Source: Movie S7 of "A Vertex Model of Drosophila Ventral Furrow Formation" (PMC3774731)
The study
The authors combine a computer model of a cell sheet, seen from the surface, with live confocal imaging of Drosophila embryos at the start of gastrulation. They ask how the apical surfaces of ventral cells change shape and area, and how mechanically coupled neighbours affect each other.

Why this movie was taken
It shows a living embryo mutant for twist (twi), a gene for a mesodermal determinant. The embryo also carries PE::sna, a transgene that drives snail independently of twist, so that snail is not partly lost as well. Spider:GFP marks cell membranes, which appear dark on a light background. Single panel, surface view of the ventral epithelium, 2 µm below the apical surface. 100 frames cover 20 min from about the end of cellularization, so about 12 s per frame (120× accelerated). No clock or scale bar is visible. The body axis is probably horizontal, but this is not labelled.

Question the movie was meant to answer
How do the outlines, areas and arrangement of ventral cells behave over time in a twist mutant?

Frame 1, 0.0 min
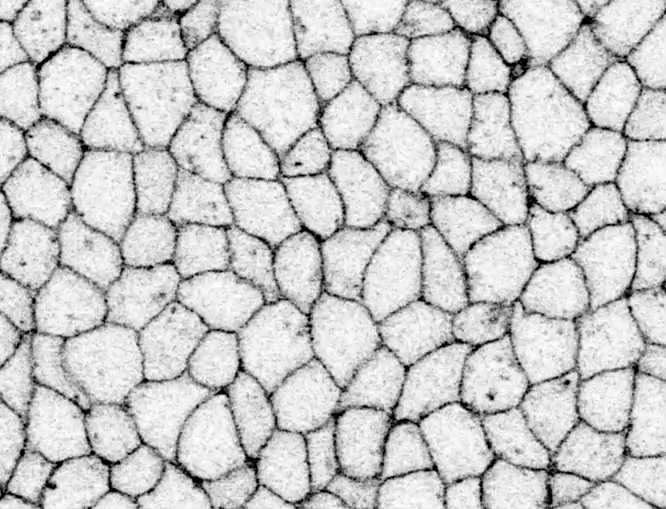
The ventral epithelium of this fly embryo is a single sheet of newly formed columnar cells, seen just below their apical surfaces, with Spider:GFP marking the shared membranes. In wild type, Twist and Snail specify the ventral cells as mesoderm. Their targets recruit actomyosin to the apical cortex through Fog and T48 signalling and Rho, and pulsed contractions pull on adherens junctions. Earlier work suggests that Snail is needed for the pulses, while Twist-dependent signalling stabilizes each gain, so cells ratchet smaller and the sheet folds inward. Here twist is missing but snail is driven by a transgene, which tests what Snail-dependent contractility can do without that stabilization, and how neighbours respond when mechanically coupled.

At this moment the sheet is intact: the cells tile without gaps, and no furrow or band of constricted cells crosses it. Yet apical areas already vary several-fold, with small apices scattered singly among large ones. Many junctions bow rather than run straight, suggesting unequal tension or pressure between neighbours. A few small cells show grainy signal inside their outlines, probably apical membrane ruffled or dipping into the optical plane. One frame cannot tell whether small cells are contracting or were simply formed small.

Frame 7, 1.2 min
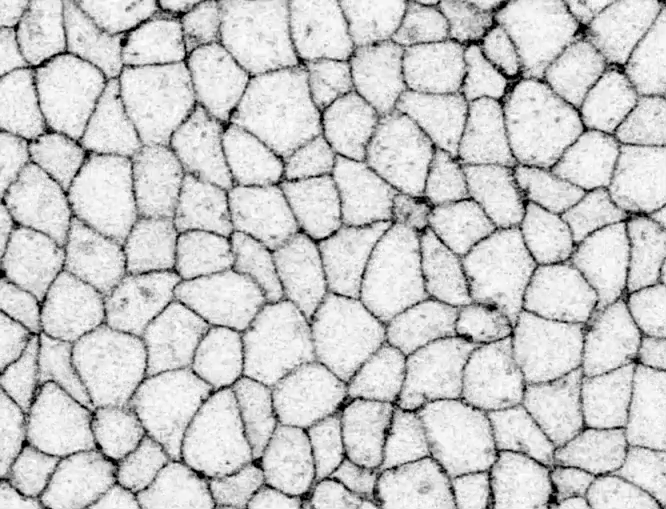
Individual cells are already reshaping, and the tissue has begun to narrow across the probable body axis, although no group of cells is visibly constricting together. Distances across that axis shorten by about 3–4%, while well-outlined cells keep their area on average. Near the centre, the smallest grainy apex shrinks by roughly a quarter and its outline crowds into a dense patch, while the large cell beside it stays broad. So at least this cell is losing area in this plane and was not simply formed small. Snail-dependent actomyosin probably drives this, though myosin is not labelled and one interval cannot show whether the gain will last.

Other cells deform without clearly shrinking: one becomes a flattened wedge and the cell next to it lengthens from a rounder form, their shared junctions bending and shifting. That fits mechanical coupling, in which a pull or push by one cell must be absorbed by those sharing its junctions. Most neighbours keep their contacts, so shape change, not intercalation, dominates. No furrow or coherent band of small cells has appeared; in wild type, pulses last roughly a minute, so this interval spans about one.

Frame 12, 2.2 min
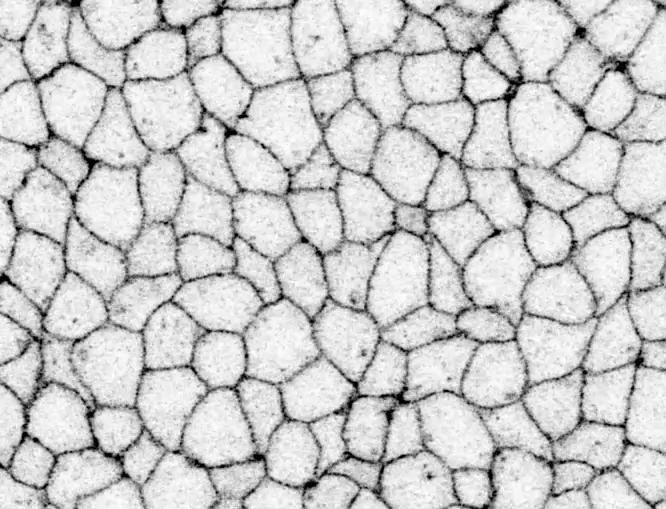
Contraction is local to single cells, but it is not balanced by release: among 53 well-outlined cells followed through this minute, 12 lose more than a tenth of their area and none gains as much. The tissue has now narrowed by about 7% across the probable body axis. The tiny apex near the centre stops condensing within the first 12–24 s: its dense, grainy outline opens into a clear four-sided cell that continues to get slightly smaller. The density was therefore probably crumpled membrane that has since smoothed or left this plane, while the loss of area was real. A minute without re-expansion does not yet show a stabilized ratchet.

Elsewhere, a small four-sided apex narrows to a triangle while the large cell beside it draws out a point toward it, and an already flattened cell thins to a lens. Either their own contractility or squeezing by neighbours could do this, and myosin is not labelled to separate them. Some cells instead become rounder. Most contacts persist, so cells are losing area and changing shape between coupled neighbours rather than rearranging, and no furrow has appeared.

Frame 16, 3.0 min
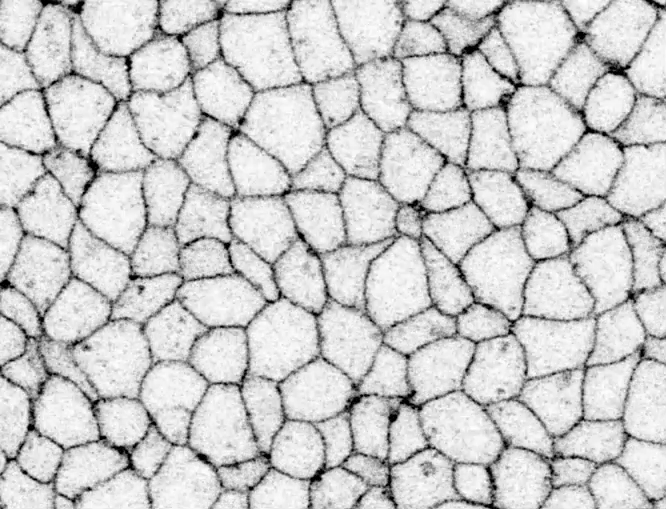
The ventral cells are still changing shape one by one, with a net loss of area and signs that apical membrane is folding or being taken in. Ten of the 53 followed cells lose more than a tenth of their area and two gain as much, and the narrowing across the probable body axis reaches about 10%. The tiny central apex turns grainy again within 12–24 s and ends rounder and slightly smaller, with dense membrane at one vertex. It has thus gone on shrinking through a second round of crumpling. Repeated weak contraction is a plausible cause, but squeezing by neighbours could also reduce it.

Elsewhere, one slender cell narrows to a slanted strip, and the grainy cell beside it becomes a compact dome. The flattened lens-shaped cell regains some height, so its change of shape was at least partly reversible. In another cell, puncta and briefly a ring appear and persist inside the outline, probably membrane pits or endocytic vesicles. A faint arc crosses the lower part of a large cell only at the end; a membrane fold is likelier than a division. Most contacts persist, and no furrow forms.

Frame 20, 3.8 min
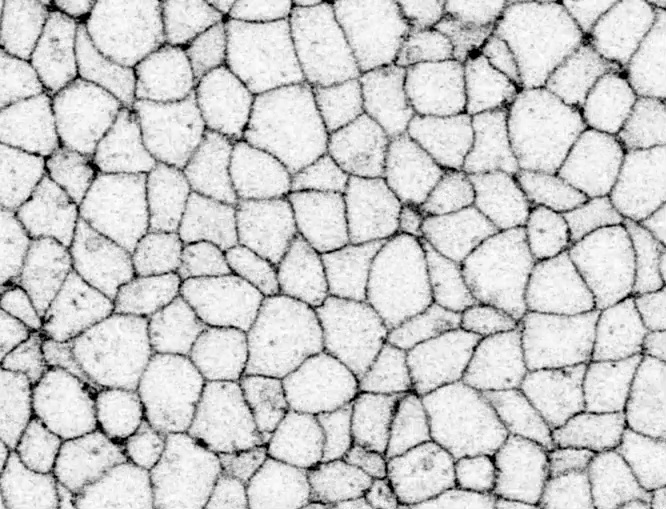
Single cells are still reshaping, but at one site the pull now involves several neighbours. Beside a cluster of small grainy cells, a rounded cell is drawn into a wedge whose tip ends at a dense vertex shared with several others. The slender cell nearby loses its long tail, which pinches down to dense membrane between two large cells, and with it well over a third of its area. Tension focused at that vertex, probably from contraction in the small cells, would explain both, though squeezing by the large cells remains possible.

The slanted strip-like cell broadens into a spindle without regaining area, so it changed shape while keeping its loss. The tiny central apex crumples again by 3.4–3.6 min, then clears slightly but is smaller than before, so it too holds its reduction. Few other followed cells change area by more than a tenth, yet the tissue goes on narrowing and is now about 14% shorter across the probable body axis. The arc in the large cell fades within 12–24 s and leaves one undivided oval, favouring a transient fold over division. Contacts mostly persist, and no coherent constricted band or furrow has formed.

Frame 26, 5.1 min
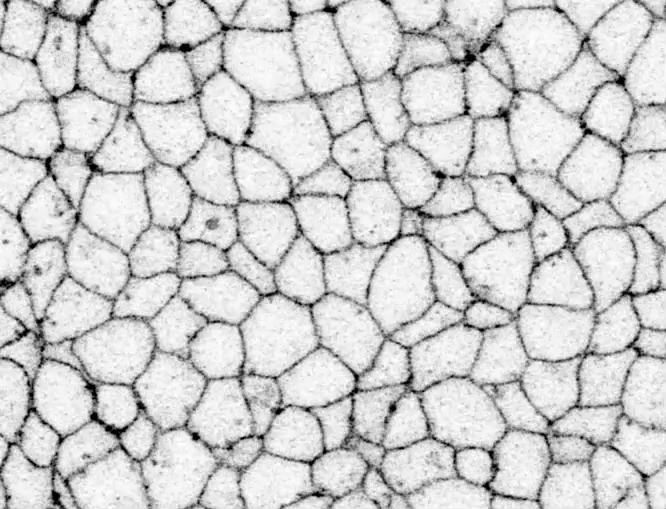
More apices shrink than expand, and two that narrow also show puncta inside their outlines. Nine of the 53 followed cells lose more than a tenth of their area and four gain as much, as the tissue narrows to about 17% below its starting width across the probable body axis. Near the persistent multicellular vertex, an elongated cell gains two or three dark puncta by 4.4 min; it is slimmer by then, and the puncta dwindle to one over the next 40 s. Elsewhere an oval cell holding a punctum tapers to a triangle by about 4.2 min, becomes briefly five-sided and is a narrower triangle at 5.1. Surplus apical membrane pinching into pits or vesicles would fit, though membrane dipping through the plane could look similar.

The large cell beside the vertex rounds up by 4.4 min, then tapers again toward the small cell separating it from that vertex. The neighbour between it and another round cell becomes star-shaped, its junctions bowed inward, so it is probably being deformed by pressure or tension in those neighbours. The tiny central apex clears again but remains small. Contacts largely persist, with no coherent constricted band or furrow.

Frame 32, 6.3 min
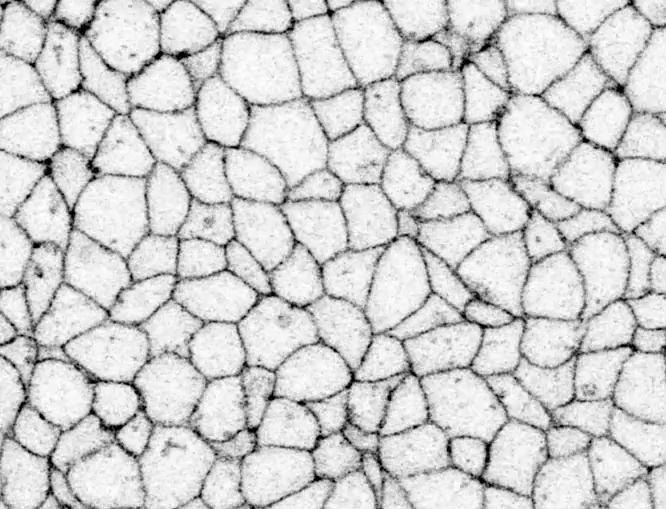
Apical membrane crumples and then smooths at several sites within about a minute, while the tissue keeps narrowing and is now about a fifth shorter across the probable body axis than at the start. One corner of a large cell, beside the small lens-shaped apex, gathers a grainy patch that is densest around 5.7 min and mostly gone by 6.3. Over the same period the lens thins to a spindle and the cell above it narrows to a pointed sliver. A local contraction at that corner could gather the membrane and strain both neighbours, though compression by the large cells is also plausible. A dense spot on the junction of a grainy, squarish cell also disperses after 5.9 min, and the cell clears without staying constricted.

Nearby, a large squarish cell becomes smaller and rounder as the one above it broadens, consistent with coupled cells exchanging area. Such exchange is not balanced overall: ten followed cells lose more than a tenth of their area and four gain as much. The multicellular vertex looks looser by 6.3 min and a cell beside it rounds up, so tension there has probably eased. The tiny central apex crumples once more but remains small. No furrow forms.

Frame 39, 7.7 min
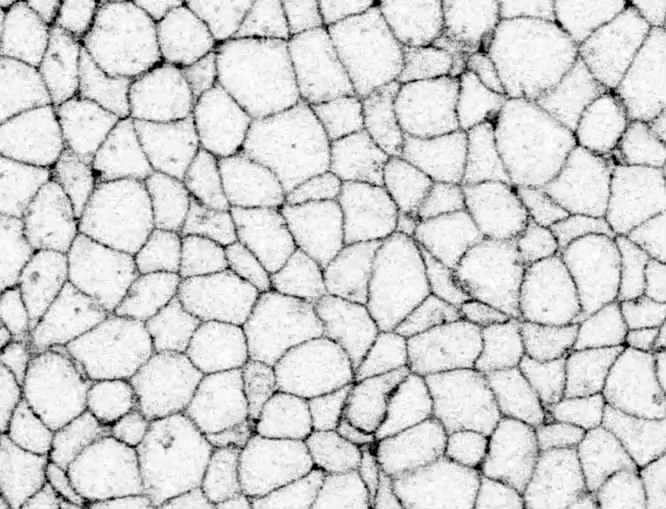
Apical area is now lost mainly in one direction: ten of the 53 followed cells shrink by more than a tenth and only one grows as much, though crumpling comes and goes in repeated rounds at some sites. At the corner of the large cell beside the lens-shaped apex, crumpled membrane gathers again, densest around 6.9–7.3 min, and is sparser by 7.7. The lens first opens slightly into an oval, then collapses to a sliver as this patch builds, leaving it at about half its area of five minutes earlier, while the large cell loses its pointed corner and rounds up. Recurrent local contraction there would fit, but compression of the lens by its neighbours still could too.

Among small cells elsewhere, membrane gathers into a dense knot by 6.7–6.9 min. The apex next to it then becomes a slanted oval with a thick, uneven rim, probably folded membrane at a strained contact, though out-of-plane tilt could add to it. By contrast, a narrow cell with puncta reopens, leaving one ring-like spot, and a small triangular apex loses its drawn-out tip and rounds up without gaining area. The tiny central apex is smaller again. Shrinking cells stay interspersed with large ones, and no furrow forms.

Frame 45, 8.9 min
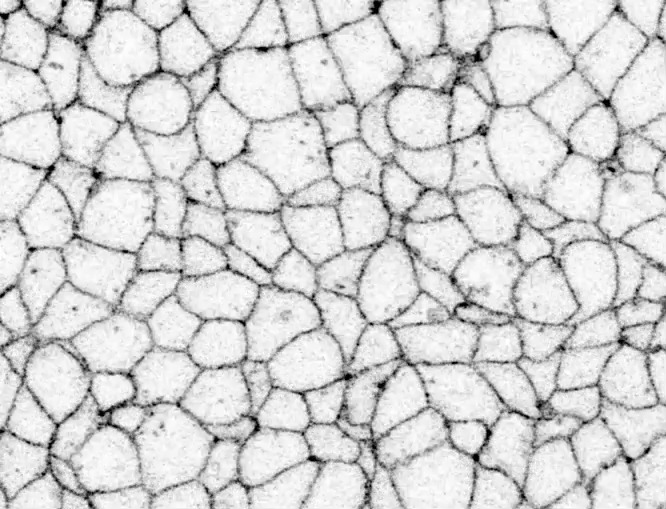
Loss of apical area speeds up in this interval, and mechanical imbalance between neighbours accompanies it. Eighteen of the 53 followed cells shrink by more than a tenth and one grows as much; a large cell beside the tiny central apex, for example, has fallen steadily to about a third of its starting area. Meanwhile some cells round up and bulge outward while smaller ones are indented. A flat-sided cell becomes almost circular, pressing into the neighbour below it. Elsewhere a round cell pushes one side into the cell beside it, which ends curved and teardrop-shaped, and the small apex between them goes from round at 7.9 min to a slightly smaller, concave-sided star. By Laplace's law, a bulging junction implies higher pressure on its concave side, so the star is probably being deformed by its neighbours as much as constricting itself.

Membrane build-ups keep resolving. The thick-rimmed slanted apex thins its outline from about 8.3 min and ends as a narrow, grainy strip, so the crumpled contact was temporary although the cell stays narrow. The corner patch beside the lens re-forms, with the lens still collapsed. The tiny central apex remains small. Tissue width is now about 28% below its starting value, with no furrow.

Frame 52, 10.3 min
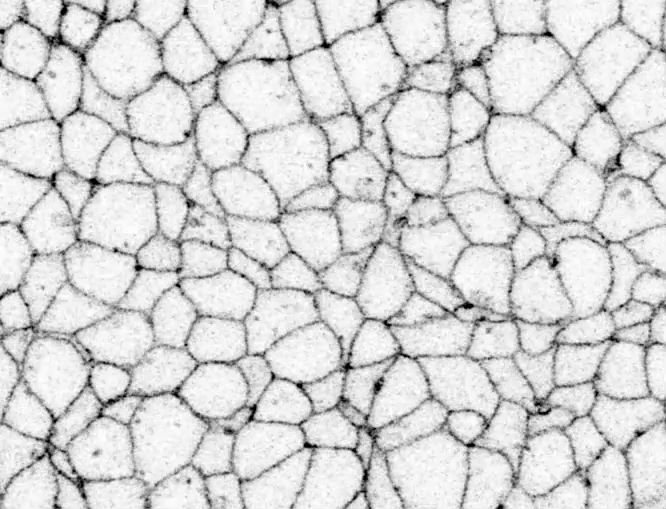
Several cells that had rounded up settle back into polygons, but the area lost by their neighbours is not regained. The nearly circular cell acquires flatter sides and broadens. The concave star becomes rounder by about 9.9 min without gaining area, and its lower side is bowing inward again by 10.3, so only its outline, not its constriction, was reversed. A dense spot appears by 9.7 min at the junction notch beside it and persists, perhaps marking folded membrane at a strained contact. Across the sheet, 19 of the 53 followed cells lose more than a tenth of their area and one gains as much.

Strain appears elsewhere. A large oval cell tapers by about 9.7 min toward the tiny central apex, where membrane becomes densely crumpled by 10.3 min, while the triangular cell below flattens late; local pulling is plausible, but so is squeezing. A ring-like structure in an adjacent cell lasts from about 9.1 to 9.9 min, then disappears, consistent with a transient pit or vesicle. The recurrent corner patch thins, rebuilds by 10.1 min and clears as its cell becomes straighter-sided, yet the lens beside it stays collapsed. The tissue has narrowed by about a third, and the cells in its middle are beginning to be drawn out along the probable body axis, with no furrow.

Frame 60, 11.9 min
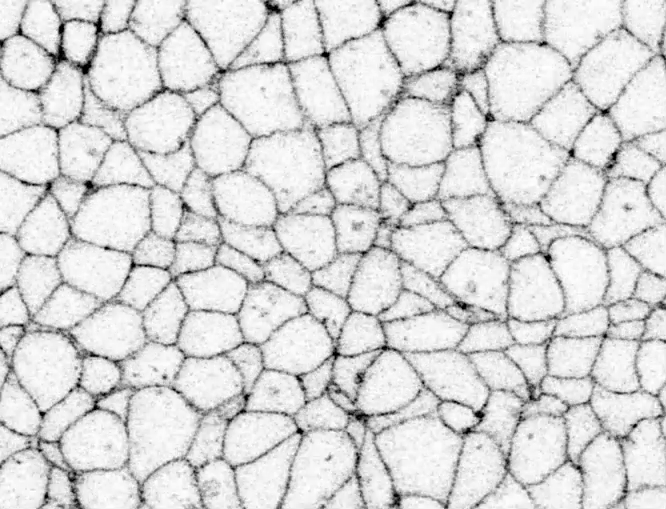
A few apices round up and enlarge while many neighbours give way, so areas are diverging: 12 of the 53 followed cells lose more than a tenth in this interval and two gain as much. A tapered cell beside the multicellular contact broadens into a rounded apex from about 11.1 min, while the strip-like cell below it thins to a narrow wedge. The small round cell at the far end of that strip flattens from 10.9 min and ends pointed, with a dense vertex at its tip at 11.9. Pressure from the rounding cell could compress the strip, but the late dense tip suggests local pulling as well. Elsewhere a polygonal cell becomes nearly circular as the small apex beside it narrows to a spindle by 11.7–11.9 min, another probable push-and-yield pair.

Membrane accumulations differ in lifetime. A dense spot where slender cells meet fades after 11.1 min without drawing their neighbours together, whereas the one on the rounding cell's junction persists and looks ring-like at 11.7, perhaps a membrane fold or pit. By now a quarter of the followed cells have less than half their starting area, and tissue width is down by about 37%. The losses are interspersed with large cells, and no compact constricted band or furrow forms.

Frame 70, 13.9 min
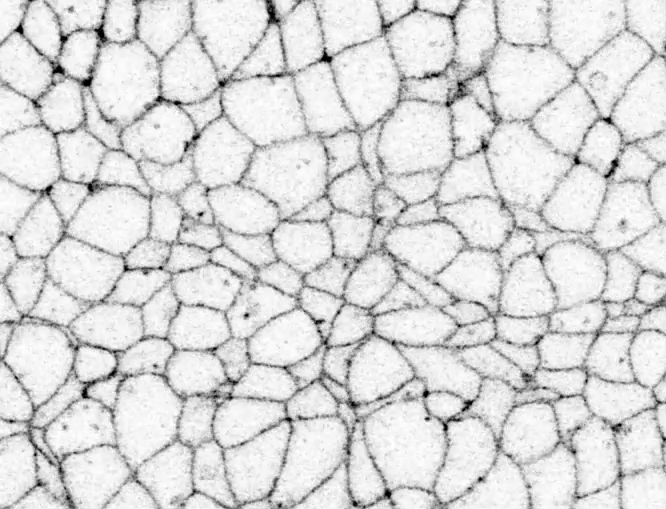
The middle of the epithelium is filling with small, slender apices as reductions accumulate: 18 of the 53 followed cells lose more than a tenth of their area in this interval, five gain as much, and tissue width is now about 41% below its starting value. The longest-lived membrane build-up meanwhile resolves. The dense, ring-like spot on the junction of the rounded cell near the multicellular contact lasts to 12.5 min, shrinks by 12.9 and is gone by 13.5, without shrinking that cell noticeably. This fits a slowly flattening or internalized membrane fold better than a stable contractile anchor.

Nearby, a round cell loses a little area as crumpled membrane gathers at its lower corner through 13.5 min. The dome-shaped cell beside it flattens after about 13.3 min and ends as a wedge drawn toward that corner, where the membrane has smoothed into thin outlines. A local pull would explain both, though squeezing is also possible. Another cell gains dark puncta and a faint ring from 12.5–12.9 min as it becomes wedge-shaped; one punctum persists, probably surplus membrane pitting or being taken in.

Slender cells in this middle zone narrow further into spindles along the probable body axis, with large round cells between them and no furrow.

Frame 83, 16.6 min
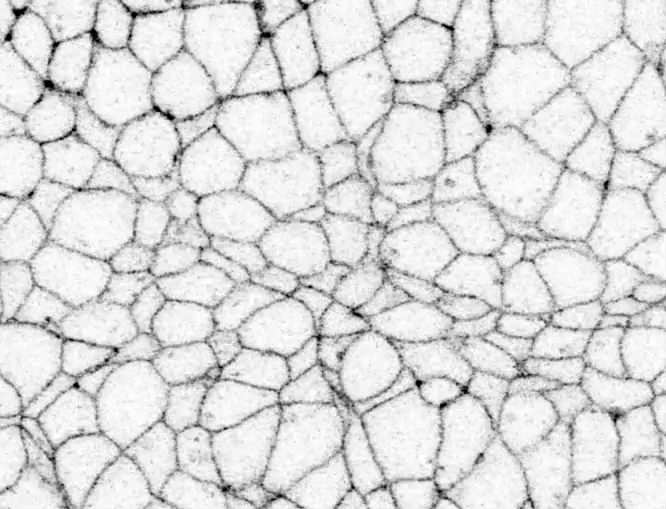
Small, slender apices now dominate a broad middle zone, where cells are on average about 1.3 times as long along the probable body axis as across it. Twenty-four of the 53 followed cells lose more than a tenth of their area in this interval and six gain as much, so the net loss continues even though large round cells still interrupt the zone. Toward one flank, a four-sided apex with a dense junction at its base stays narrow to about 14.7 min, then that density shrinks and the cell becomes taller and tapered by 16.6. It regains only about a tenth in area, so this is mainly a change of shape as local tension eases, and not evidence that a constriction failed to hold.

Elsewhere a polygonal cell becomes nearly circular by about 15.4 min and stays round, while the crescent-shaped cell beneath it shrinks to a narrow, pointed remnant. Membrane thickens at the rounding cell's contact with two large neighbours, probably marking strain or folding there. A small apex below rounds up as its punctum disappears and remains small, so squeezing by neighbours or its own contraction could be responsible. The tissue is now a little more than half its starting width, and no furrow forms.

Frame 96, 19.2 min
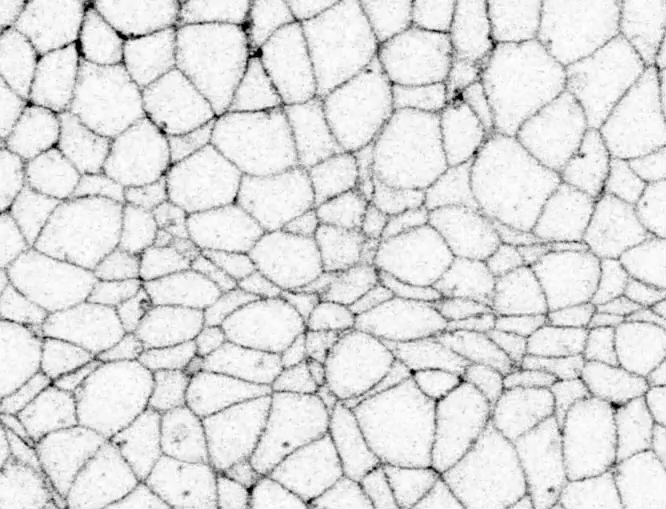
Near the end of the movie, the ventral cells are still losing area overall, and the middle zone has not folded. Nearly half of the followed cells are now below half their starting area, while about one in seven is larger than at the start, and the tissue is about half as wide across the probable body axis. Within the zone, a small grainy apex collapses to a crumpled streak by about 18.4 min. The small round apex above it then gains puncta and, by 18.8, a ring-like structure that is fading at 19.2 as the cell looks slightly smaller. Surplus apical membrane being pitted or internalized would fit, though membrane dipping through this plane could look similar.

Nearby, a nearly circular cell and the neighbour sharing its dense junction become more angular from about 18.4 min, and the density shrinks by 19.2, so tension or pressure there has probably rebalanced.

Many slender apices are now stretched along the probable body axis between large round cells. In wild type, constricting cells also elongate along this axis, but as a continuous band. Here cells have lost much apical area, yet unevenly and slowly, so the uneven pattern and not only weak holding may be what prevents a coherent furrow within these 19 min.

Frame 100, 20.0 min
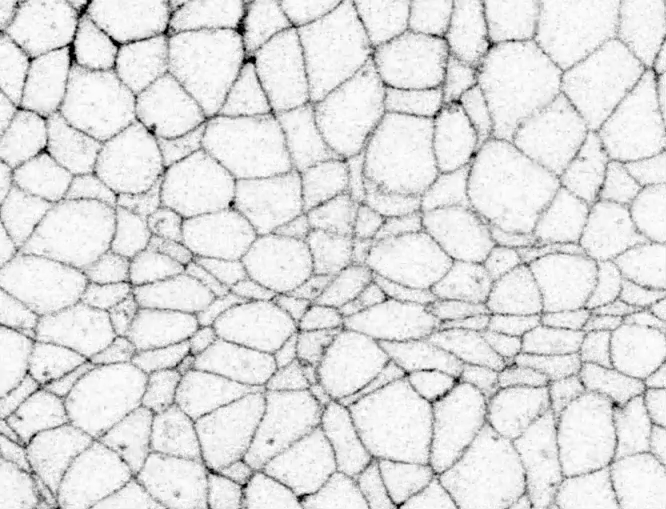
In the last minute a few small apices loosen, but the middle zone as a whole keeps its reduced area. The small round apex with the fading ring-like structure shows a hooked, dense structure at 19.4 min. It then clears to a sharply outlined round cell by 19.6–19.8, close to its size of a few minutes earlier, and a ring reappears inside it at 20.0 without collapse. Apical membrane therefore seems to fold, or be taken in, repeatedly here with little lasting loss of area. The crumpled streak beneath it also loosens into a narrow cell with a visible outline, so that collapse was at least partly reversible.

Farther from the zone, a dense, grainy cluster between large cells thins into distinct junctions around a small polygonal apex, probably as local tension eases. A dense knob on the rounded cell's upper junction persists, so relaxation is not uniform.

No followed cell regains more than a tenth of its area in this minute. By 20 min the tissue is about half as wide across the probable body axis, with slender apices still interrupted by large cells and no furrow. Contractility that is uneven without Twist could produce this, and so could squeezing from the sides, because myosin was not imaged.

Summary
Without Twist, but with Snail supplied, the ventral epithelium slowly and unevenly loses apical area without folding. At 0 min the sheet is intact but apices are already unequal, unlike the nearly uniform ones in the study's wild-type movie. From the first minutes the tissue narrows across the probable body axis: by about 14% at 3.8 min, a third at 10.3 and half at 20.0. Its length along the axis ends almost unchanged. Single apices meanwhile crumple, become wedges, spindles or stars, or round up and bulge.

Most reductions last. Of 53 well-outlined cells followed throughout, nearly half end below half their starting area; 36 fall by at least 30% at some point, and none of these regains more than half of its loss. A tiny central apex shrinks to about 9 min and is still tiny near 14. A concave star that rounds up by about 9.9 min and a four-sided apex that tapers by 16.6 change shape more than area. A crumpled streak loosens by 20.0. About one followed cell in seven enlarges, so large round cells interrupt a middle zone of slender cells stretched along the axis, and no furrow forms.

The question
The movie answers the question largely. Outlines change continually, often in push-and-yield pairs (7.7–12 and 15–16.6 min). Areas fall on average and become more uneven: followed cells end at a median of about 0.54 of their starting area, ranging from about 0.14 to 1.65. In the wild-type movie, central cells reach about half their area in roughly 7 min, with a much narrower spread. The arrangement is stable, as about nine in ten initial contacts between followed cells persist to 20.0 min.

Earlier work found that pulses in twist-depleted embryos are mostly unratcheted and relax (PMC4445457, PMC7054018). Here, net losses are mostly retained, so failure to hold area is not the main visible behaviour; slow, uneven constriction is. The tracking favours well-outlined cells and would miss brief pulses. Without a myosin label it cannot separate active constriction from squeezing, and one embryo per genotype, with start times only roughly matched, cannot prove that losing Twist is the cause.

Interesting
First, the tissue halves its width without a furrow or matching extension along the axis. Residual contraction could pull it in, or flanking ectoderm could push; ectodermal shortening continues even when invagination is blocked (PMC9081377). I am confident of the narrowing, unsure of the cause. A wider field, cross-sections and laser cuts between middle and flank would test it.

Second, puncta and rings recur inside apices, often as they narrow (4.4, 12.5–12.9, 18.8–20.0 min). They may be pits or endocytosis of surplus membrane; tubular apical endocytosis is known to be prominent in ventral cells at furrow onset (PMC3753550). Confidence is moderate to low, because folds look similar. Z-stacks, an endocytic marker and dynamin inhibition would distinguish these.

Third, cells with very different fates lie side by side: one large cell beside the tiny apex falls steadily to about a fifth of its area by 13.7 min, while a nearly circular cell elsewhere grows by about two thirds. Cells may differ in contractility, or early winners may stretch the losers. Confidence in the divergence is high, in its cause low; imaging myosin with membranes, and comparing embryos with and without PE::sna, would help.

